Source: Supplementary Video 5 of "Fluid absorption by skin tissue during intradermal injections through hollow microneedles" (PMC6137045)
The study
The authors inject water through a single hollow microneedle (700 µm high, 100 µm lumen) into excised, stretched pig abdominal skin, and image the tissue in cross-section by optical coherence tomography (OCT) while recording flow.

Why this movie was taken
It is a processed version of an OCT recording (Inj1, 17.2 frames/s, real-time playback), made to show where tissue moves. Input pressure is 100 kPa; the needle is pulled back 0.3 mm in this experiment. Each map compares small windows (3 pixels wide) in consecutive OCT images and is averaged over 3 maps. Bright pixels (pale yellow here; the paper describes greyscale) mean high correlation, i.e. stationary tissue; dark pixels mean low correlation, i.e. deforming tissue or noise. Noise is greater in the upper dermis, where the OCT signal is weak. Water itself is not detected. Single panel, a section through about the middle of the needle; skin surface towards the top, imaged from below through a transparent PDMS backing. Scale bar 0.5 mm. No clock is printed.

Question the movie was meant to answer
Where in the skin is tissue deforming or stationary around the injection, and does this change over time?

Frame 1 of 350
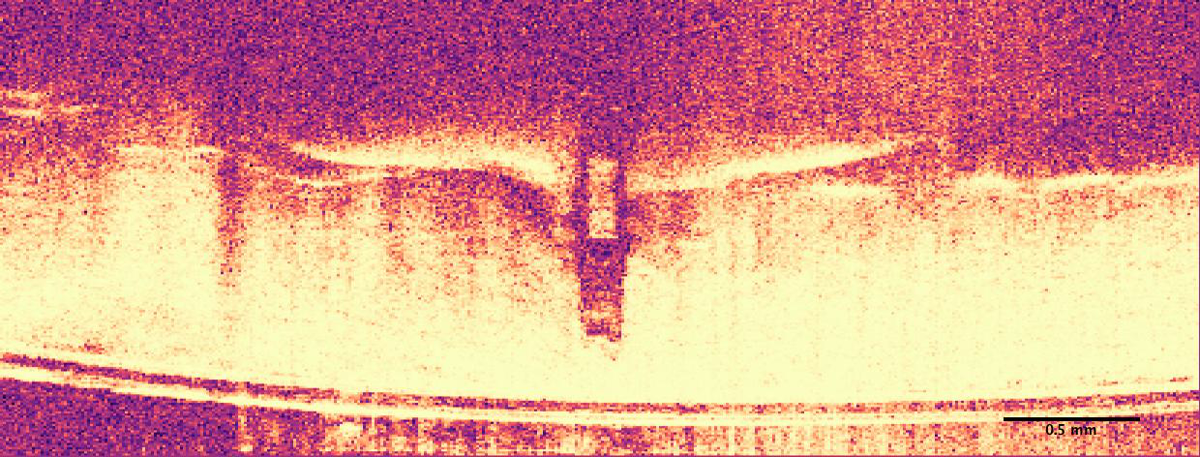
The system is a sheet of excised, stretched pig skin pierced by a hollow microneedle. Most of its thickness is dermis: a hydrated collagen and elastin meshwork holding interstitial fluid in narrow spaces, beneath a thin, stiffer epidermis whose stratum corneum resists water. Intact dermis conducts water poorly, so fluid driven in at 100 kPa must seep through the matrix, push fibres apart or leak back along the needle. With no blood or lymph flow, the tissue cannot clear it, and mechanics and permeability decide where it goes. The experiment asks which tissue gives way and for how long. Water is invisible here, so its effect must be read from matrix movement.

At this moment the dermis is essentially at rest: correlation is high from beside the needle down to the backing, with no low-correlation zone spreading from the tip. The needle occupies the dark central column, whose low correlation need not mean moving tissue. The bright band spreading from its shaft lies 0.6–0.7 mm above the tip, nearly the needle's full height, so it is probably the needle's base with skin pressed against it, and the dermis below is compressed between base and backing. Darker patches in the upper dermis flanking the needle, and a narrow streak farther to one side, could be slight deformation, but weak signal there explains them equally well. Injection-driven deformation is therefore not yet evident.

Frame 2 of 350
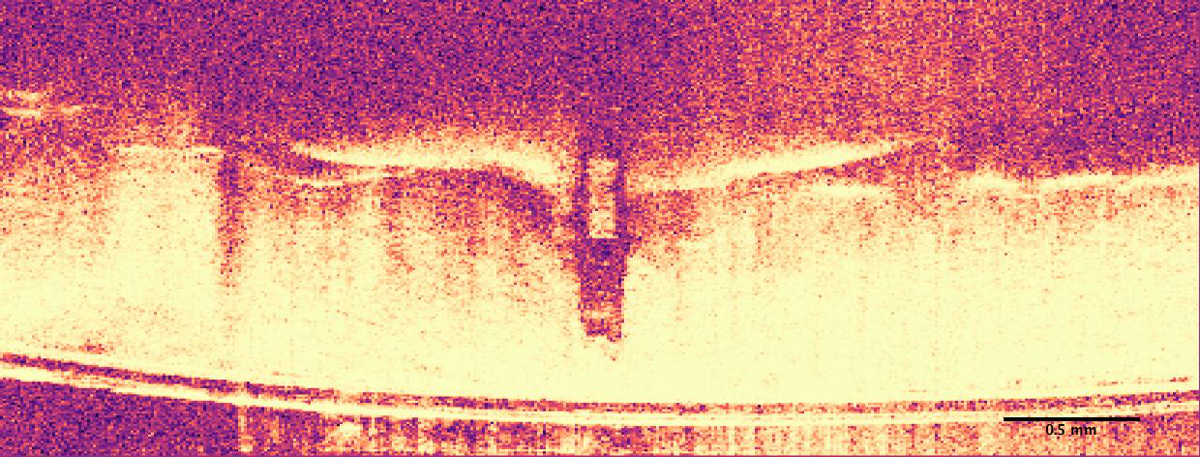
The skin has not visibly responded in this interval of about 0.06 s: the dermis beside and below the needle tip stays highly correlated down to the backing, so its collagen network is still mechanically at rest. Pressurised water entering faster than the matrix could take it up would push fibres apart and should decorrelate the tissue around the tip first, and no such zone has appeared. Either the pressure has not yet reached the tissue, or any inflow is too small to shift the fibres detectably; the map cannot separate these, because water itself is unseen.

The low-correlation streak to one side of the needle and the patches in the upper dermis keep their position and extent, with only pixel-level flicker. That slightly favours locally weak signal, perhaps under a skin furrow or hair, over deformation, although successive averaged maps may share images and so are weak independent evidence.

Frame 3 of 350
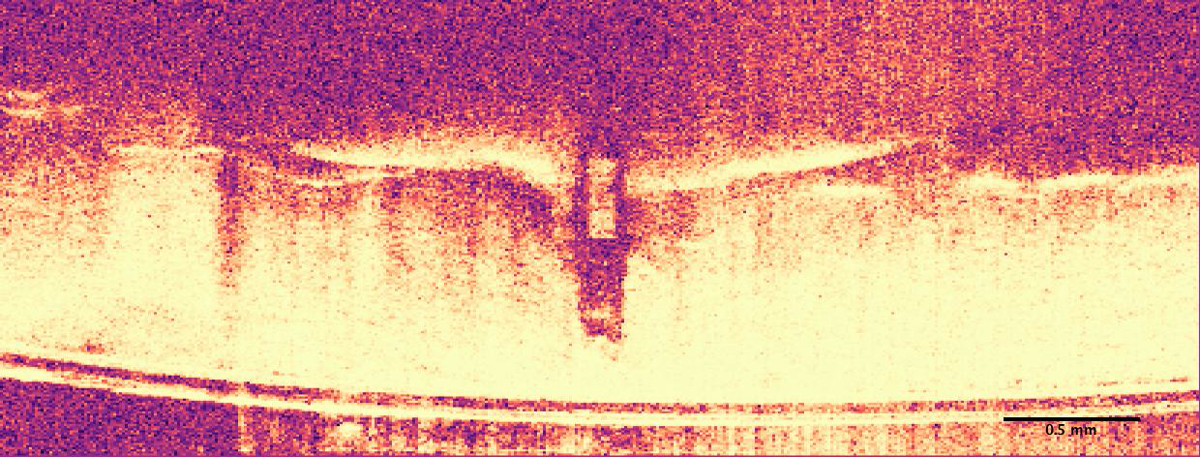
The dermis is still mechanically at rest: the matrix beside and beneath the needle tip stays highly correlated down to the backing, and the differences in the upper dermis next to the needle shaft are no larger than pixel flicker. The injection has therefore not yet visibly strained the collagen network.

The stillness also bears on the tissue's earlier loading. Stretched, punctured skin is viscoelastic and, in other mechanical tests, keeps creeping as its fibres realign and interstitial fluid redistributes. The needle column still reaches its original depth, so the dermis remains indented and has had no chance to recoil. Any creep after insertion is too slow to decorrelate the deeper dermis between consecutive images. That part of the tissue thus gives a quiet baseline against which injection-driven deformation should stand out, whereas the noisier upper dermis could hide small movements.

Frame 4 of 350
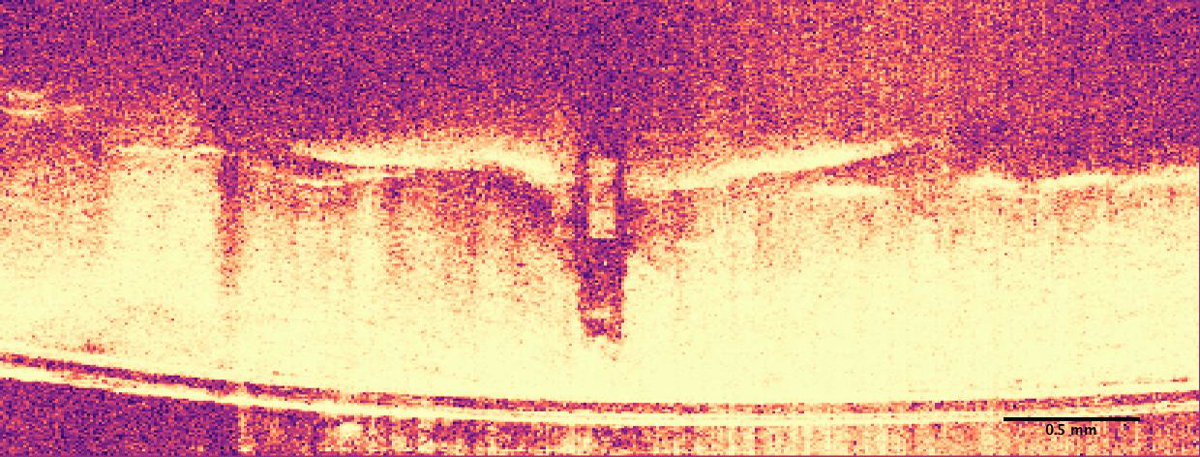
The dermis stays mechanically quiet: its collagen network remains highly correlated beside and beneath the needle tip down to the backing, and no deforming zone has opened there. The low-correlation streak to one side and the patches beneath the surface layers keep their outlines, changing only by pixel flicker.

If the averaging is a running window of three maps, this is the first frame that shares no map with frame 1, so it gives firmer evidence that the tissue was at rest throughout, roughly 0.2 s. The fixed streak now looks more like a site of persistently weak signal than a brief tissue movement, though steady local motion is not excluded. Any water entering so far is probably too little to displace fibres detectably, or the pressure has not yet reached the matrix.

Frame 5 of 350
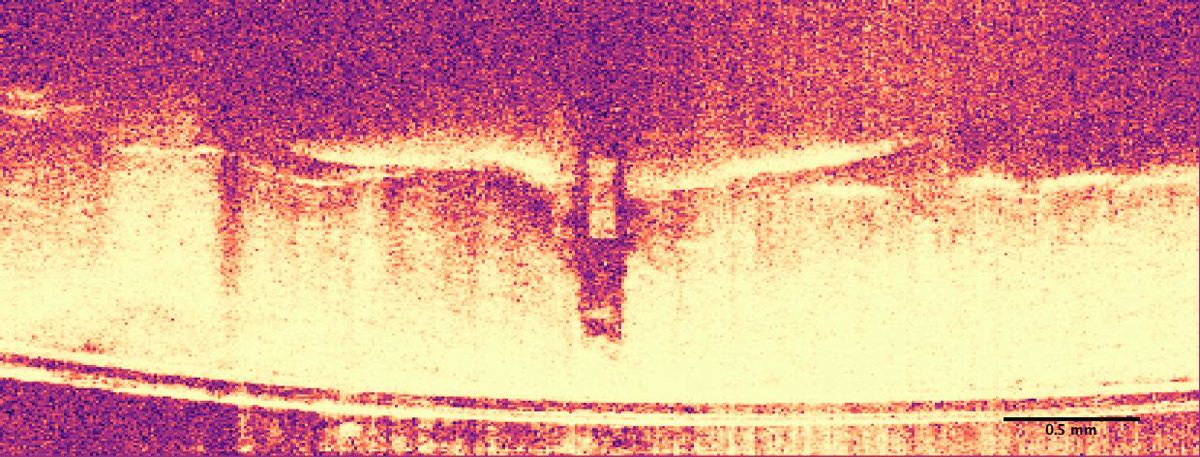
The skin still shows no mechanical response: the dermal collagen network beside and beneath the needle tip remains highly correlated down to the backing, with no deforming zone opening at the tip.

Skin more than 1 mm from the needle gives a useful comparison. Its surface layers hold their contour, and the shallow dermis just beneath them shows scattered low-correlation speckle that changes only from pixel to pixel, while the deeper dermis stays uniformly correlated. Speckle this far from the injection, without any shift of the overlying surface, is probably weak-signal noise rather than strain. Part of the similar speckle nearer the needle may have the same origin, although the denser patches flanking the shaft could also include slight local movement. The sheet as a whole is therefore neither visibly lifting nor sliding, and any inflow so far remains below what the matrix reveals.

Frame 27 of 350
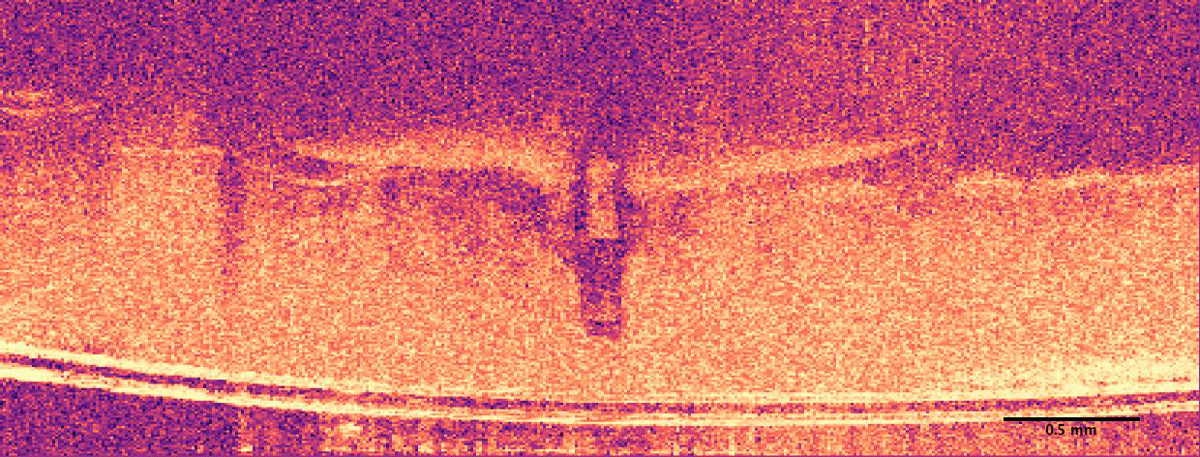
The needle begins to pull back, and the resting skin jolts with it: after staying still for more than a second, nearly the whole dermis and the surface layers lose correlation within a single frame step. The OCT recording of this injection shows tip and base about 0.16 mm higher in the matching image, roughly half of the planned 0.3 mm. The fall is partial and widespread, to roughly two-thirds above noise, as expected if one of the three averaged maps decorrelated almost completely.

The dermis more than 1 mm from the needle loses nearly as much correlation as that beside the tip, so this is not a wetting front: water cannot seep that far so quickly. More likely the stretched sheet, pinched between needle base and backing, is released as a mechanically coupled whole. The backing lines, and a thin band just above them, stay correlated, arguing against a whole-image fault and showing that the skin moves relative to a fixed base. Retraction also relieves compression under the tip, which could let water in, but no distinct injection zone can yet be separated from the recoil.

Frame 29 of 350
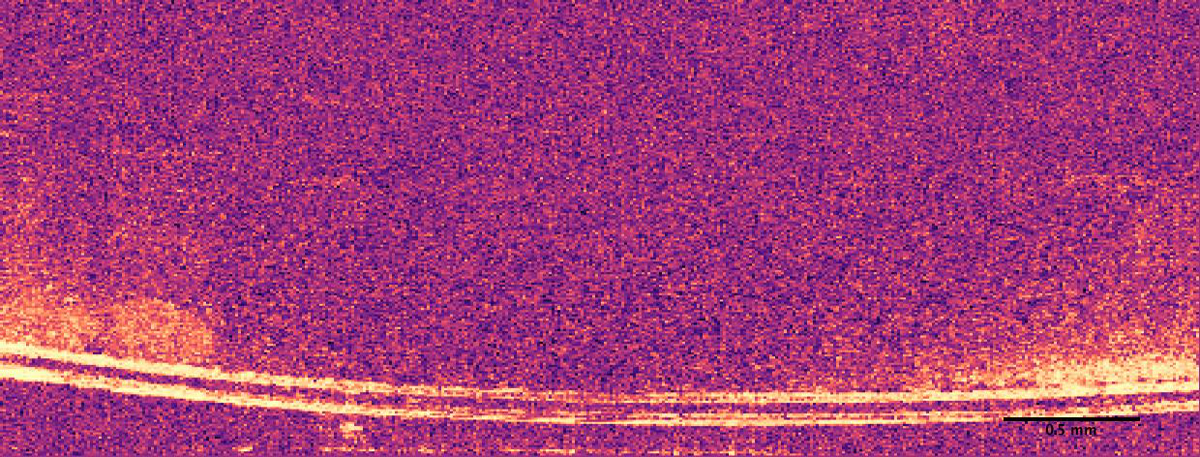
The skin is now in sustained motion: almost the whole dermis, the surface layers and even the needle outline have lost correlation. The fall came in near-equal steps over three consecutive frames, as expected if all three averaged maps are now decorrelated, so the tissue has moved throughout about 0.17 s. The OCT recording shows that retraction itself took only about 0.12 s: by the previous frame the needle had risen 0.28–0.30 mm and stopped. What still moves is therefore skin following and recoiling after the needle, with water probably entering the unloaded matrix.

Tissue hugging the backing well away from the needle stays partly correlated on both sides, whereas beneath the tip the loss reaches almost to the backing. The collagen sheet is thus being strained from the needle region, while its distant base is held, probably by friction or adhesion. One quiet patch ends abruptly beneath the old streak, perhaps at a structural boundary. Recoil and swelling cannot be told apart here. The map is saturated, so neither the size nor direction of movement can be read from it, and water need not have spread this far.

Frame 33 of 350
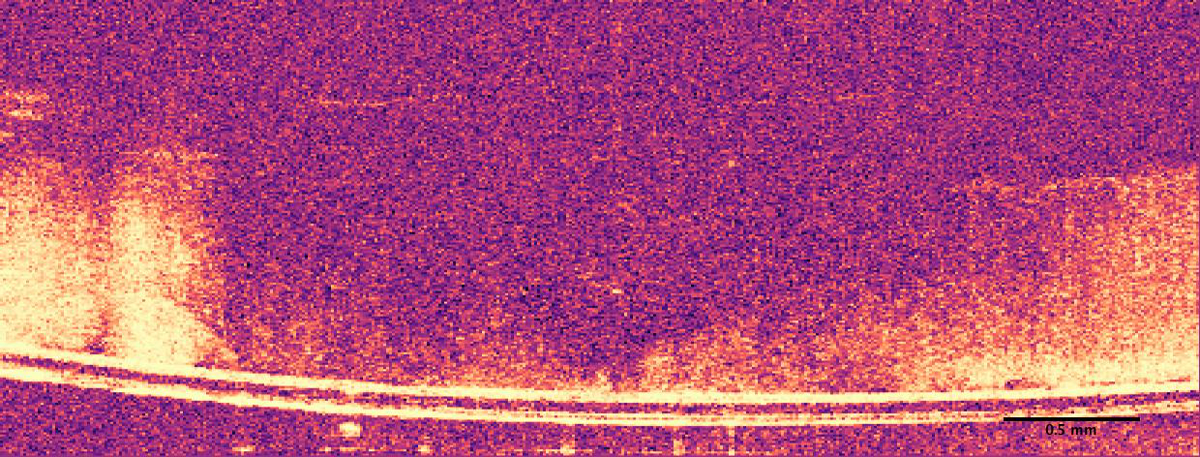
The skin's motion is becoming local to the needle: over about 0.23 s the outlying dermis comes to rest while a broad region around the needle keeps deforming. Correlation returns first in tissue near the backing and far from the needle, then extends upward and inward. One flank recovers mostly within three frames, so with three-map averaging it probably stopped almost at once. The opposite flank recovers more gradually, suggesting that strain dies away slowly there.

The moving region is now roughly bowl-shaped, over 2 mm wide through the mid-dermis and narrowing toward the backing, where even tissue beneath the needle has partly recovered. This fits a collagen sheet held at its base and strained from the needle outward. Its edge is abrupt on the fast flank, perhaps where stiffness or fibre connection changes. The needle itself is already still in the OCT recording, so continuing inflow and viscoelastic recoil after retraction are the likely drivers. A faint line has reappeared about 0.2 mm above the original bright band, marking the raised needle base. The bowl shows strain rather than the extent of water, and weak signal leaves its upper limit uncertain.

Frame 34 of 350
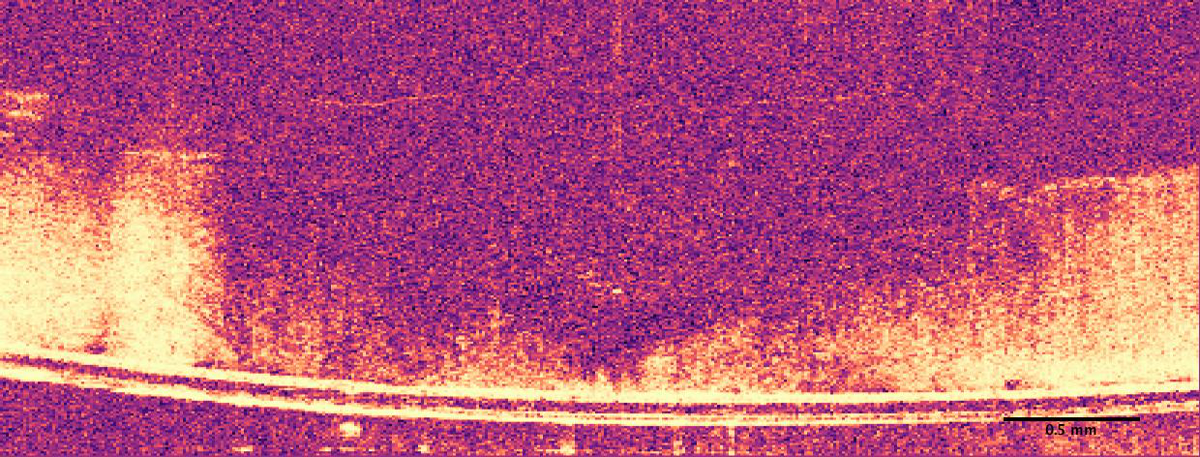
The dermis keeps settling from its base and outer flanks inward, while the tissue around the needle is still being strained. On the slowly recovering flank, correlation climbs higher through the dermis and the surface layers reappear as a thin, nearly continuous line, so the full thickness is coming to rest there. On the other flank the dermis is more fully correlated but its inner edge has not moved, which strengthens the idea of a structural boundary that limits how strain passes through the collagen.

Close to the backing, tissue on both sides of the needle axis recovers, leaving a narrow low-correlation notch that reaches almost to the base. It lies just under the place the tip occupied before retraction, not directly at the raised tip. This tissue was well correlated before the jolt, so weak signal is an unlikely cause. The matrix that the deep needle had indented is probably still deforming, by elastic re-expansion, by water entering the space the tip left, or by both. Map averaging makes the recovery look slightly delayed.

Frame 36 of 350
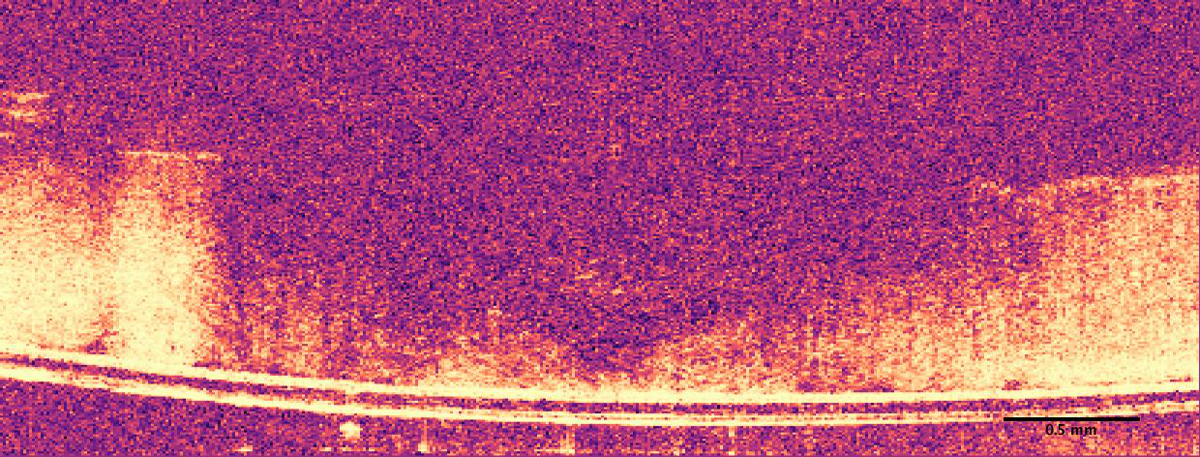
The skin's settling has slowed sharply. Over about 0.12 s the tissue around the needle keeps deforming and regains almost no correlation, while the outlying dermis stays where it was, largely at rest. The abrupt edge on one flank holds its place, the sloping edge on the other barely moves, and the narrow notch beneath the former tip position persists.

A brief dip at the periphery between these frames has reversed. It repeats about every four frames, also in the OCT recording, so it probably reflects uneven image timing rather than renewed motion spreading outward.

The needle is already stationary, so continued strain must come from the tissue or the water: viscoelastic creep of collagen released from compression, fluid pushed into the matrix at constant pressure, or both. A purely elastic rebound should already have ended, which modestly favours these slower processes. Consecutive averaged maps overlap, so the interval is too short to decide between them.

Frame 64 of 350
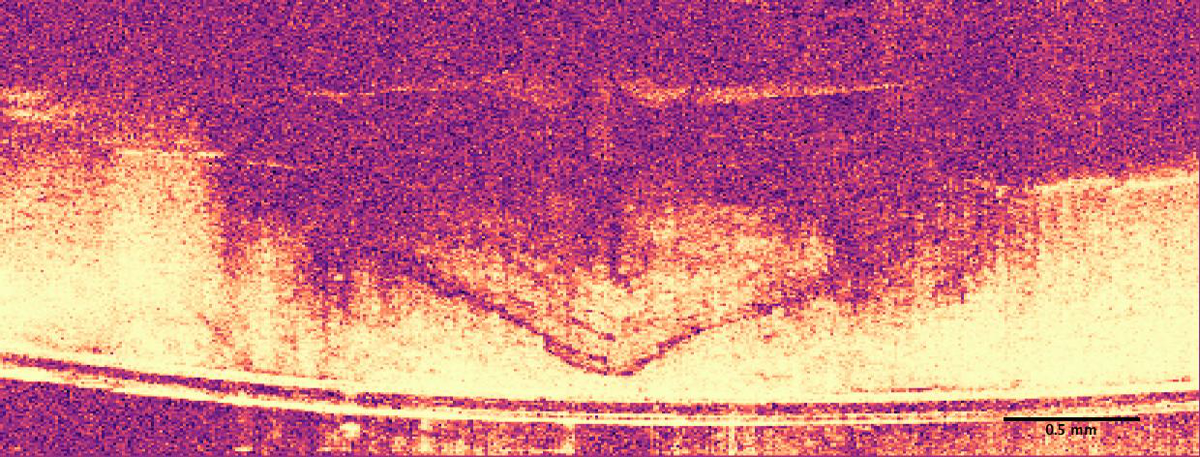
Over about 1.6 s, the broadly moving dermis has largely come to rest, and deformation is now concentrated in narrower zones. Collagen beside and beneath the needle is highly correlated again, as expected if rapid recoil after retraction has given way to slower creep and swelling.

A thin, V-shaped low-correlation band, about 1.6 mm across, now separates the quiet deep dermis from less correlated tissue around the needle, and its place barely changes over the last 0.3 s. Its apex lies about 0.35 mm below the shallower dark notch, which marks the retracted tip, and less than 0.1 mm below the tip's original depth. The V is far wider than the needle, so it is not simply the puncture. It is more likely the shear boundary between dermis re-expanding upward and dermis held against the backing. The second injection in this series leaves the same V. A water-filled cleft would also look dark, because it scatters little light.

The line above the needle region is probably the stationary needle base. Farther out, past the abrupt and streaked low-correlation zones, the skin surface still lies about 0.3 mm below it.

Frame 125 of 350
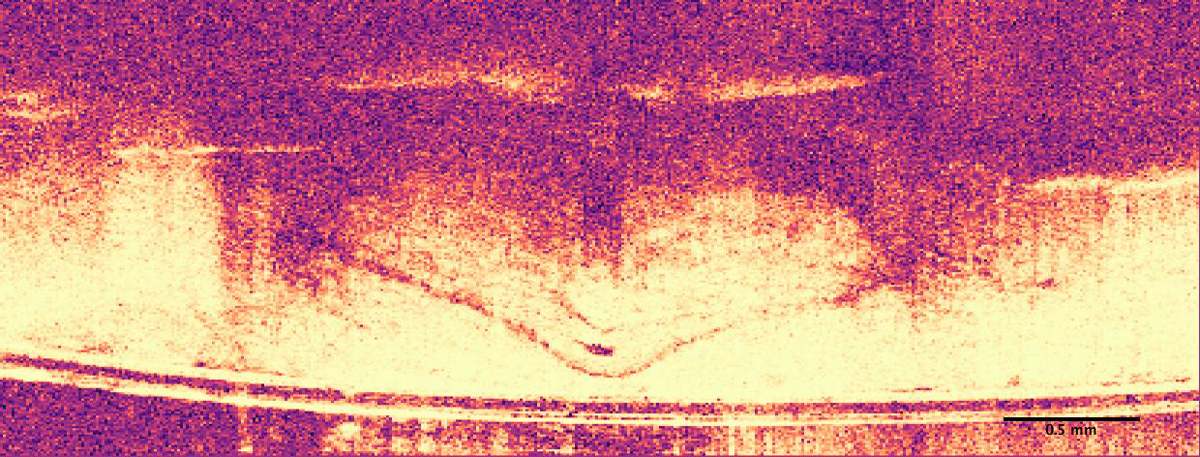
Over about 3.5 s the tissue around the needle quietens, while the zone of strain moves outward through the dermis. Two broad lobes beside the needle have regained correlation, and the low-correlation margin on one flank has shifted about 0.2 mm away from the needle, roughly 0.06 mm/s; the other margin also moves outward. Beyond the lobes the skin surface rises about 0.07 mm on both flanks, just over 1 mm from the axis. Water spreading through the matrix probably swells and lifts successive rings of skin, although slow creep could contribute.

The quiet lobes are not motionless: in the OCT recording parts of them rise about 0.02 mm, too slowly to decorrelate. They therefore move as nearly intact blocks. The line above them hardly shifts near the needle, as expected of its fixed base.

The V-shaped band has thinned, one arm is nearly faded, and the other has crept a few hundredths of a millimetre deeper, so shear there is dying away. Just above its apex, near the tip's original depth, a pocket about 0.1 mm wide stays dark. It is also dark in OCT, so it is probably a fluid-filled void left when the needle withdrew.

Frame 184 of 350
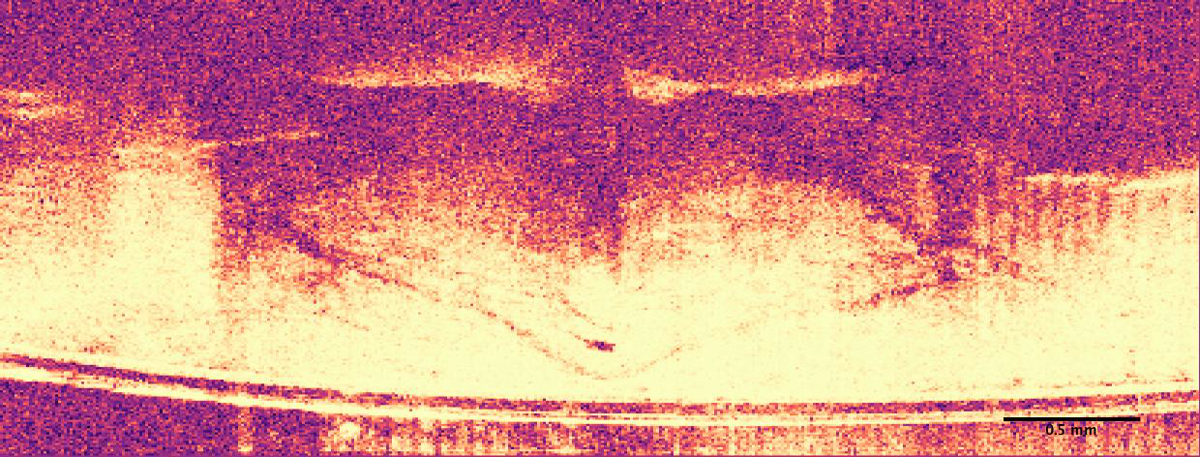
Over about 3.4 s the raised area keeps widening, but so slowly that most of its matrix counts as stationary. The low-correlation margins move about another 0.1 mm outward on each flank, near 0.03 mm/s and slower than before, and quiet lobe tissue fills in behind them. The skin surface beyond each lobe rises about 0.05 mm on its needle side, so a line previously level at one outer flank now tilts up. Water is probably still swelling the dermis and raising skin progressively farther out, while the lobes rise as nearly intact blocks. Above the lobes, the line that probably marks the needle base barely changes.

The V-shaped band fades further without shifting: one arm is almost gone, and the other is distinct mainly in its outer part. Shear there has probably nearly stopped, or a cleft has closed; a wide, permanently open cleft now looks unlikely. The small pocket stays dark.

On one side the travelling margin has narrowed into branching strands. Strain is probably concentrating between lifted and anchored tissue, though vertical streaks nearby suggest that shadowing contributes.

